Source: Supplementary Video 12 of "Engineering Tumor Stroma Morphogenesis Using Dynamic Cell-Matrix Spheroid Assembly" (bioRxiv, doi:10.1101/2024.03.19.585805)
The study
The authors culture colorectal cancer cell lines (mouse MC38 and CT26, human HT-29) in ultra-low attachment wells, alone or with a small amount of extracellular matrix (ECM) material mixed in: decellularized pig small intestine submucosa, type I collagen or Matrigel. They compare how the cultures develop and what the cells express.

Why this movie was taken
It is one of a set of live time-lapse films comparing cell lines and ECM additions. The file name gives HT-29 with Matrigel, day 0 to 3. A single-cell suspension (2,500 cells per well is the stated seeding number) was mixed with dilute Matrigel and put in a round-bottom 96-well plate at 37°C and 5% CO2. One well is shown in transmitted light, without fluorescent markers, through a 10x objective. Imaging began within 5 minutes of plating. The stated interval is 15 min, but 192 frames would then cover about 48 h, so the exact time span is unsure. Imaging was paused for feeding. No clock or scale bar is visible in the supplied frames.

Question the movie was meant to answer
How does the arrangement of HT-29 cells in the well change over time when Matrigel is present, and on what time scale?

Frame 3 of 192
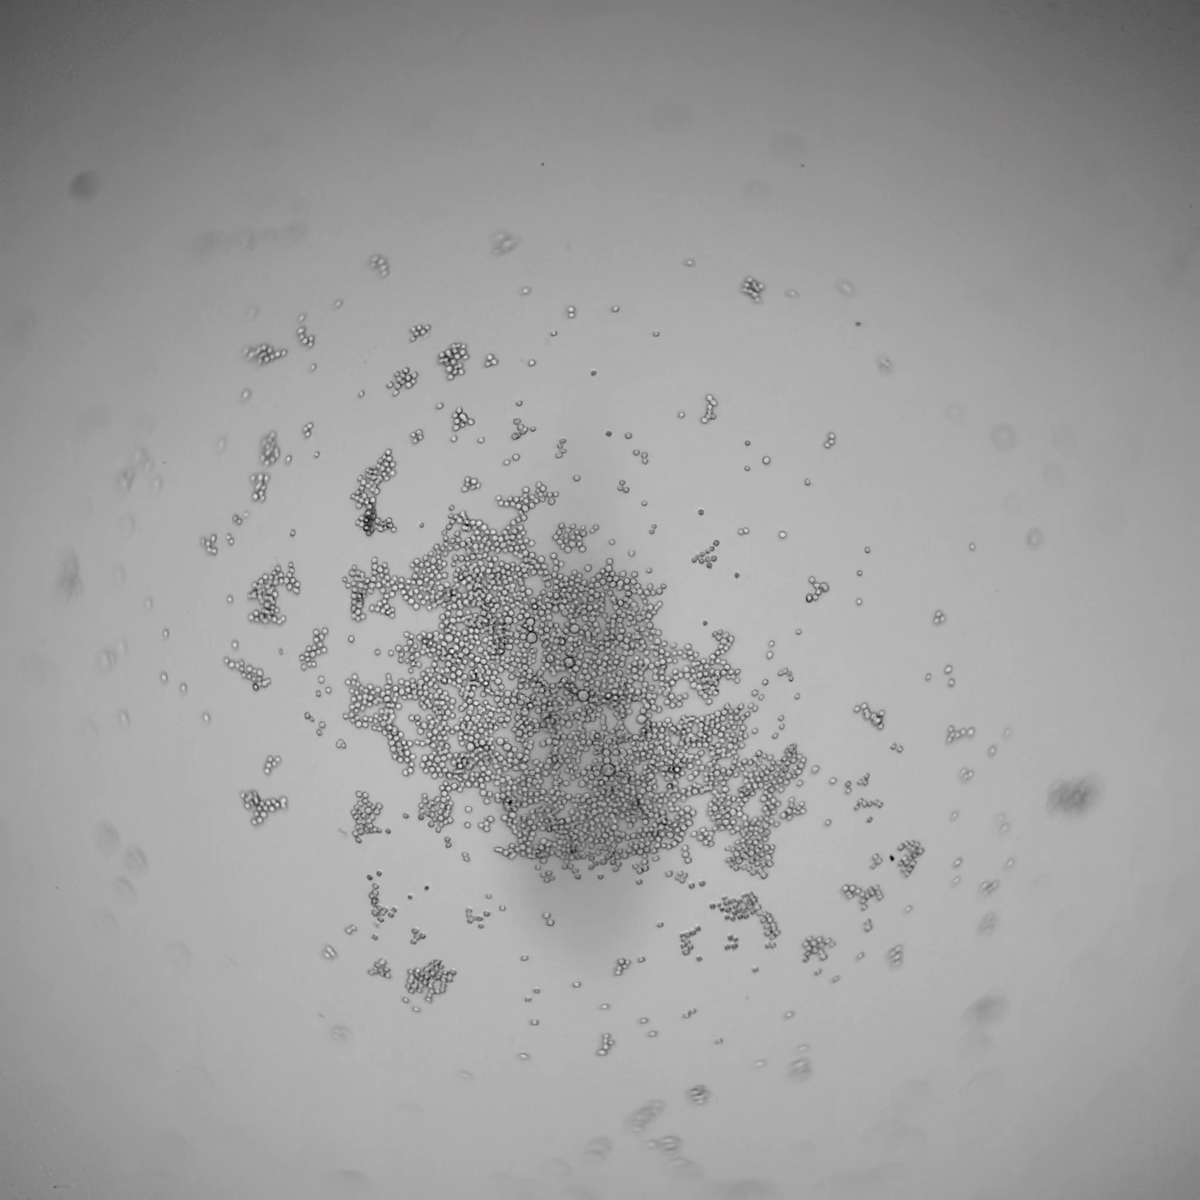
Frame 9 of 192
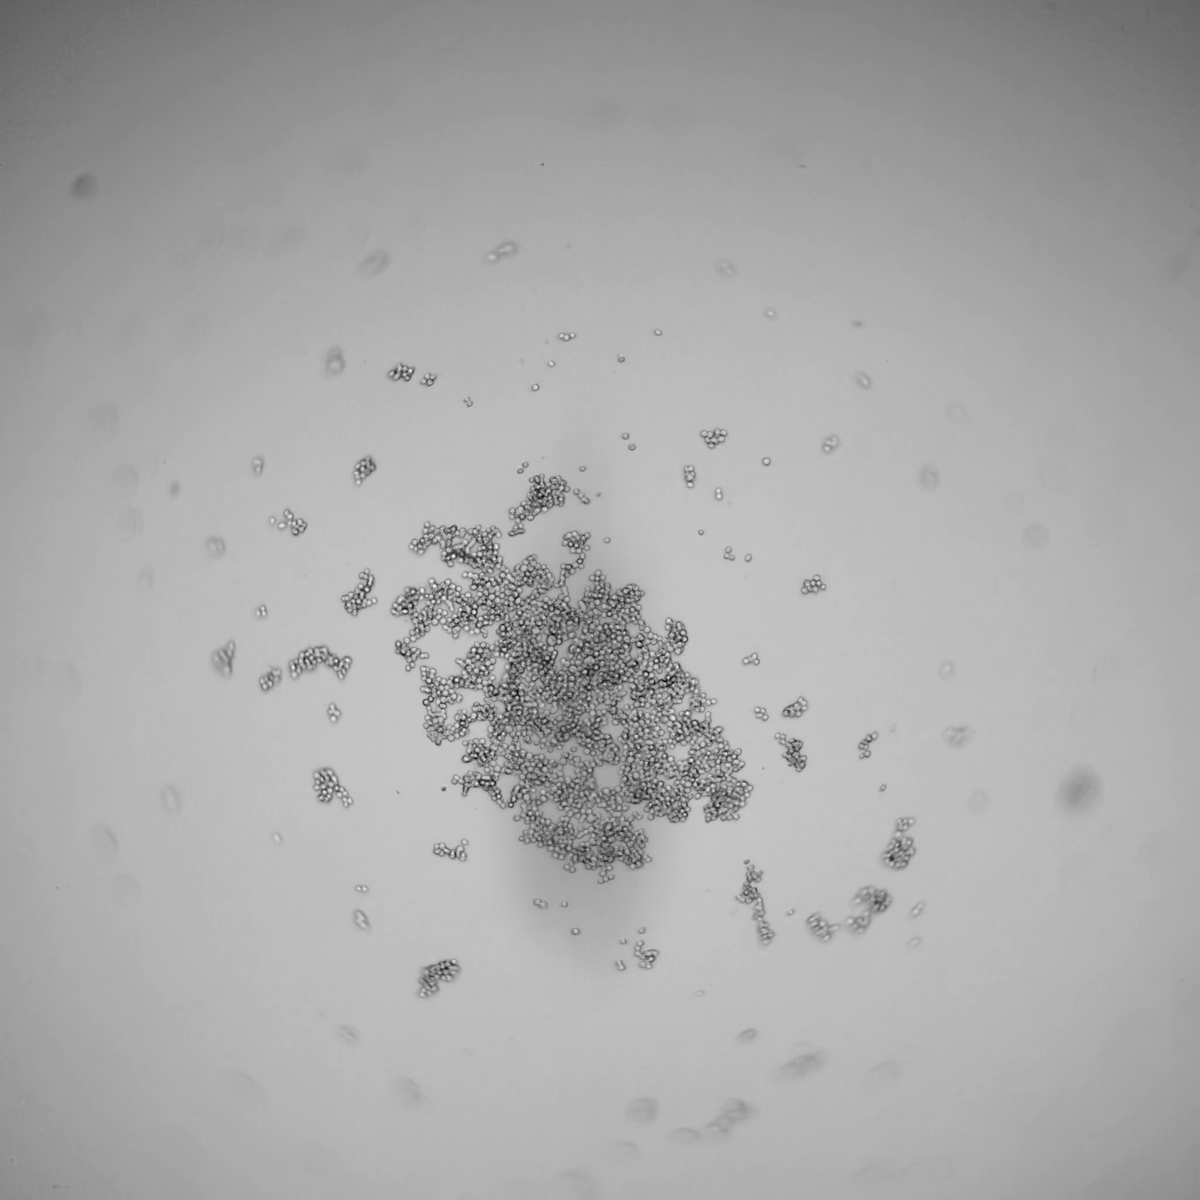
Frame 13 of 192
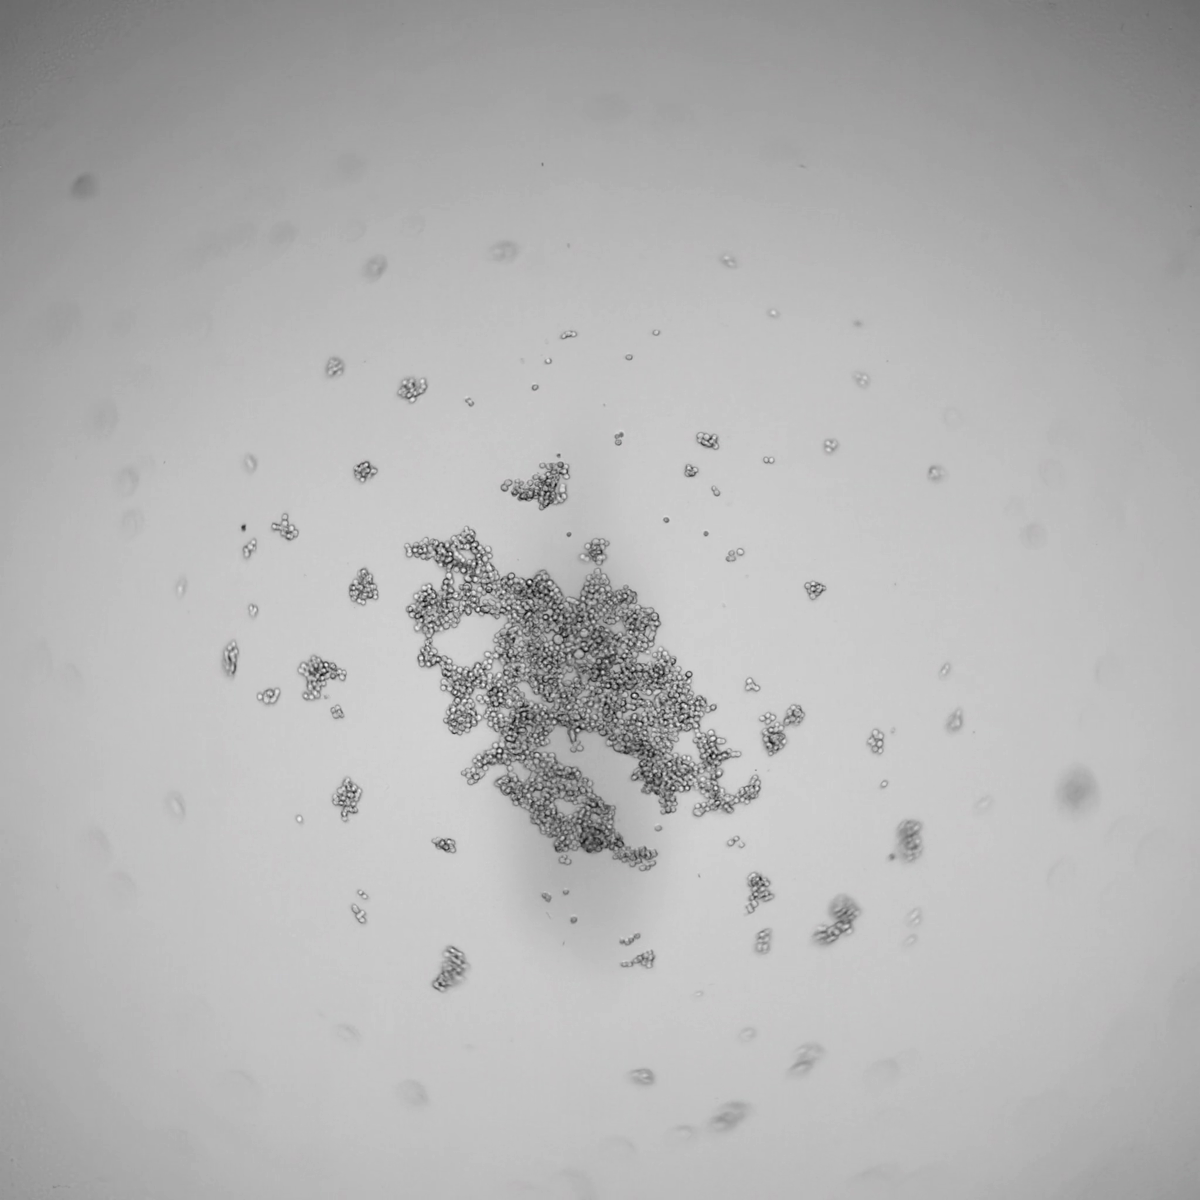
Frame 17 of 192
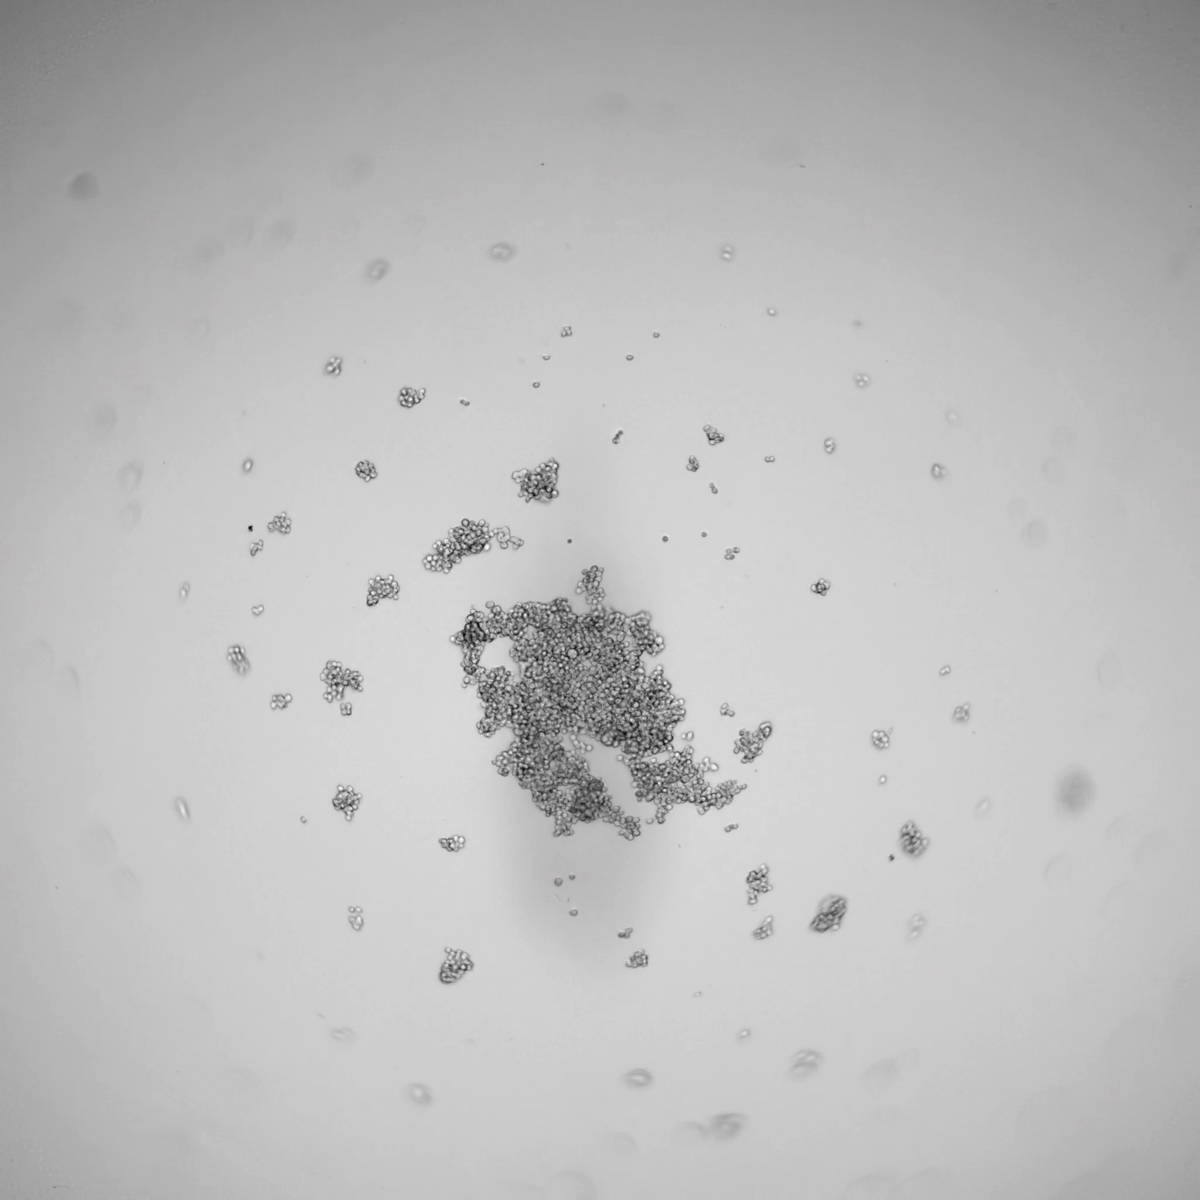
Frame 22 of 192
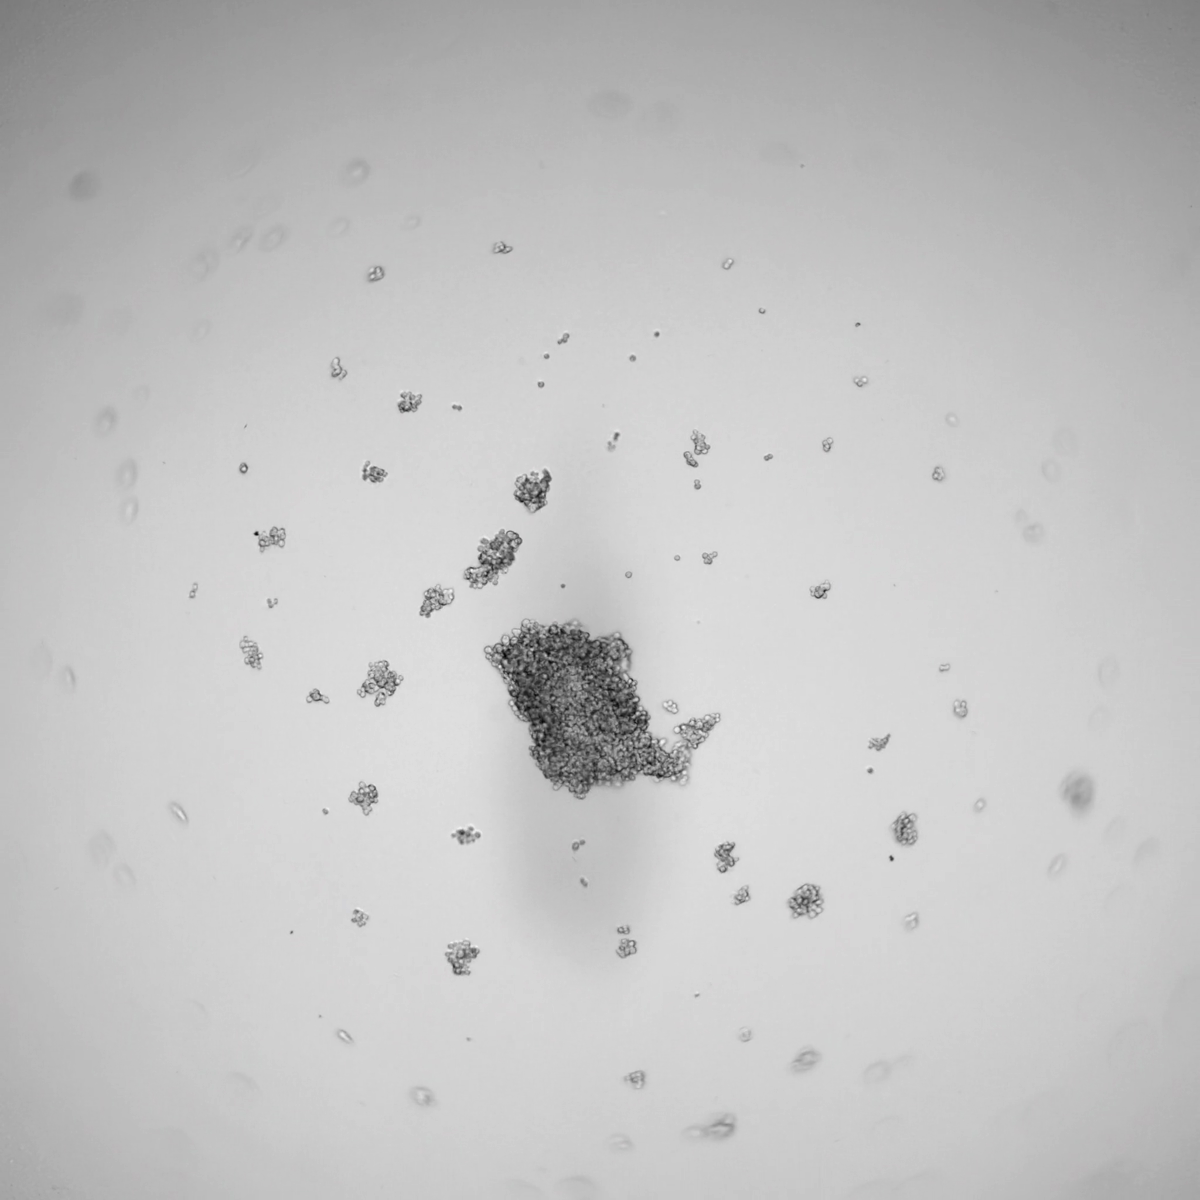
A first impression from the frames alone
The HT-29 raft tears under its own contraction, heals most of the tears, then collapses quickly. Seen: between frames 9 and 13 the raft's outer span hardly changes while a cleft and holes open inside it. By frame 17 the upper arm has broken off. By frame 22 the cleft and flank hole are gone and the footprint is far smaller. The raft's separate clumps also tighten without any connection to it. Inference: local pulling develops before the contacts can carry load across the whole sheet, so the sheet fractures first and contracts as one body only once enough contacts hold. The earlier comparison with the matrix-free well (an almost unbroken disc at frame 9, and slower shrinkage) suggests Matrigel adds early grip that makes the sheet both more contractile and more fragile. A collapse delayed until load-bearing contacts link up would be more specific than 'Matrigel affects aggregation'.

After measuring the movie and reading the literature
Floating cancer-cell raft splits, recloses, then compacts
In one well with dilute Matrigel, a loose raft of human colon cancer cells drew into denser lobes so that gaps opened between them and a piece broke off, then the gaps closed as the raft balled up; gaps also opened and closed, to varying degrees, in the three other wells opened in which a raft formed, one of them without Matrigel.

The decisive tests of cause, blocking myosin, cadherin or integrins in replicate rafts of matched shape, cannot be run on these films. What follows is one HT-29 + Matrigel raft, compared with three other raft-forming wells.

When HT-29 cells settle with dilute Matrigel they do not pack into the smooth disc seen without matrix; the raft is ragged and perforated by frames 3-5. A cleft then widens from about 6 px at frames 9-10 to 44 px at frame 13, while cell-free area peaks at 12.2%. The upper-left arm is free by frame 15; cleft and flank hole are closed by frames 20-22. Fourteen neighbouring clumps show no drift. The event is real.

The first reader was right that, across the cleft, the outer span hardly changes: 5% shorter from frame 9 to 13 while filled length falls 19%. For the whole raft it does change: hull area falls 17%, covered area 22%. The later collapse is not a separate step; area loss climbs smoothly from 4.0% per frame at frame 9 to 10.7% at frame 20.

The motion favours local retraction. Tracked lobe centres stay 139-140 px apart at four analysis settings, and outer edges move in, not out, while inner edges withdraw from gaps already visible at frames 4-9. That argues against pieces sliding apart. How much each lobe tightens is uncertain, because it varies with the setting and is mostly in one direction. Whether myosin does the pulling is untested.

Gaps also open and close in 3 of 3 other raft wells: strongly in CT26 + Matrigel, modestly in MC38 + Matrigel, weakly and late in HT-29 alone. Gaps peak before fastest shrinkage in 2 of 4 raft wells, with it in 1 and just after it in 1, so a general delay is not supported. Fig. 3b shows matrix-free MC38 and CT26 discs becoming patchy and gap-filled before compacting. Gap opening therefore does not need Matrigel. Timing and severity might, but that is one HT-29 well against one, with unmatched shapes, and the authors suspect plate movement altered formation.

The paper describes rapid, localized clusters with Matrigel but, in the passages and figures opened, neither cleft nor closure. Holes in early aggregates are noted in PMC6023212 and aggregation-compaction phases in PMC6361217. Verdict: a real event, a new case of a known kind, with an unproven hint that sub-gelling Matrigel makes HT-29 rafts compact earlier and less evenly.

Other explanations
1. First reader's model, collapse delayed until load-bearing contacts link up: about 15%. For: 7-frame gap in this well; outer span across the cleft nearly fixed. Against: smooth acceleration; no delay in 2 of 4 raft wells.
2. Plate movement or handling as main cause: about 10%, plausible contributor. For: authors suspect plate movement slowed formation; an arm peels abruptly at frame 22 in the matrix-free well. Against: widening is progressive over frames 10-13 and inner edges retract.
3. Sliding of rigid pieces on the bowl: under 5%. For: bowl shape. Against: lobe centres and outer edges do not move apart; 14 neighbouring clumps barely move.
4. Focus, drift, splice or segmentation artefact: under 3%.
Compatible with the best reading, not exclusive of it: uneven settling alone, with no Matrigel-specific mechanics, sets where gaps form (about 50%). For: at frame 3 this raft is ragged while the matrix-free one is a packed disc; shapes were unmatched.

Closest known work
Nearest opened: PMC6023212 (passages). Same: holes lacking cells often appear inside the forming spheroid at the initial stage (filled digitally), and clusters attach and detach. Differs: microwells, no Matrigel, holes treated as a segmentation nuisance.
PMC6361217 (passages). Same: aggregation, compaction, growth; E-cadherin stabilises contacts, actin needed. Differs: no cleft, no Matrigel.
Source preprint Fig. 3b (opened): disc to gap-filled patches to compact body without ECM in MC38 and CT26; not discussed.
PMC8399878, PMC7162899, PMC4941362: openings only, ECM- or method-dependent aggregation.
Left as new: one frame-by-frame example in HT-29 + Matrigel of a wide cleft opening by inner-edge retraction and then closing.

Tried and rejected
A coarse texture mask filled the cleft and was replaced. One script returned nothing and was rerun. Cleft-width lines after frame 17 discarded because they run into open medium. Collagen and SIS wells rejected as raft controls. My earlier wording that gaps peak before or with fastest shrinkage in all four raft wells was wrong: it fails in one. Lobe tightening size was found to depend on flow window, so it is no longer quoted as one value. Fig. 3b could not fix the frame interval; times stay in frames. The literature searches, which read titles and openings, found no raft tearing with Matrigel; that is not proof of absence.

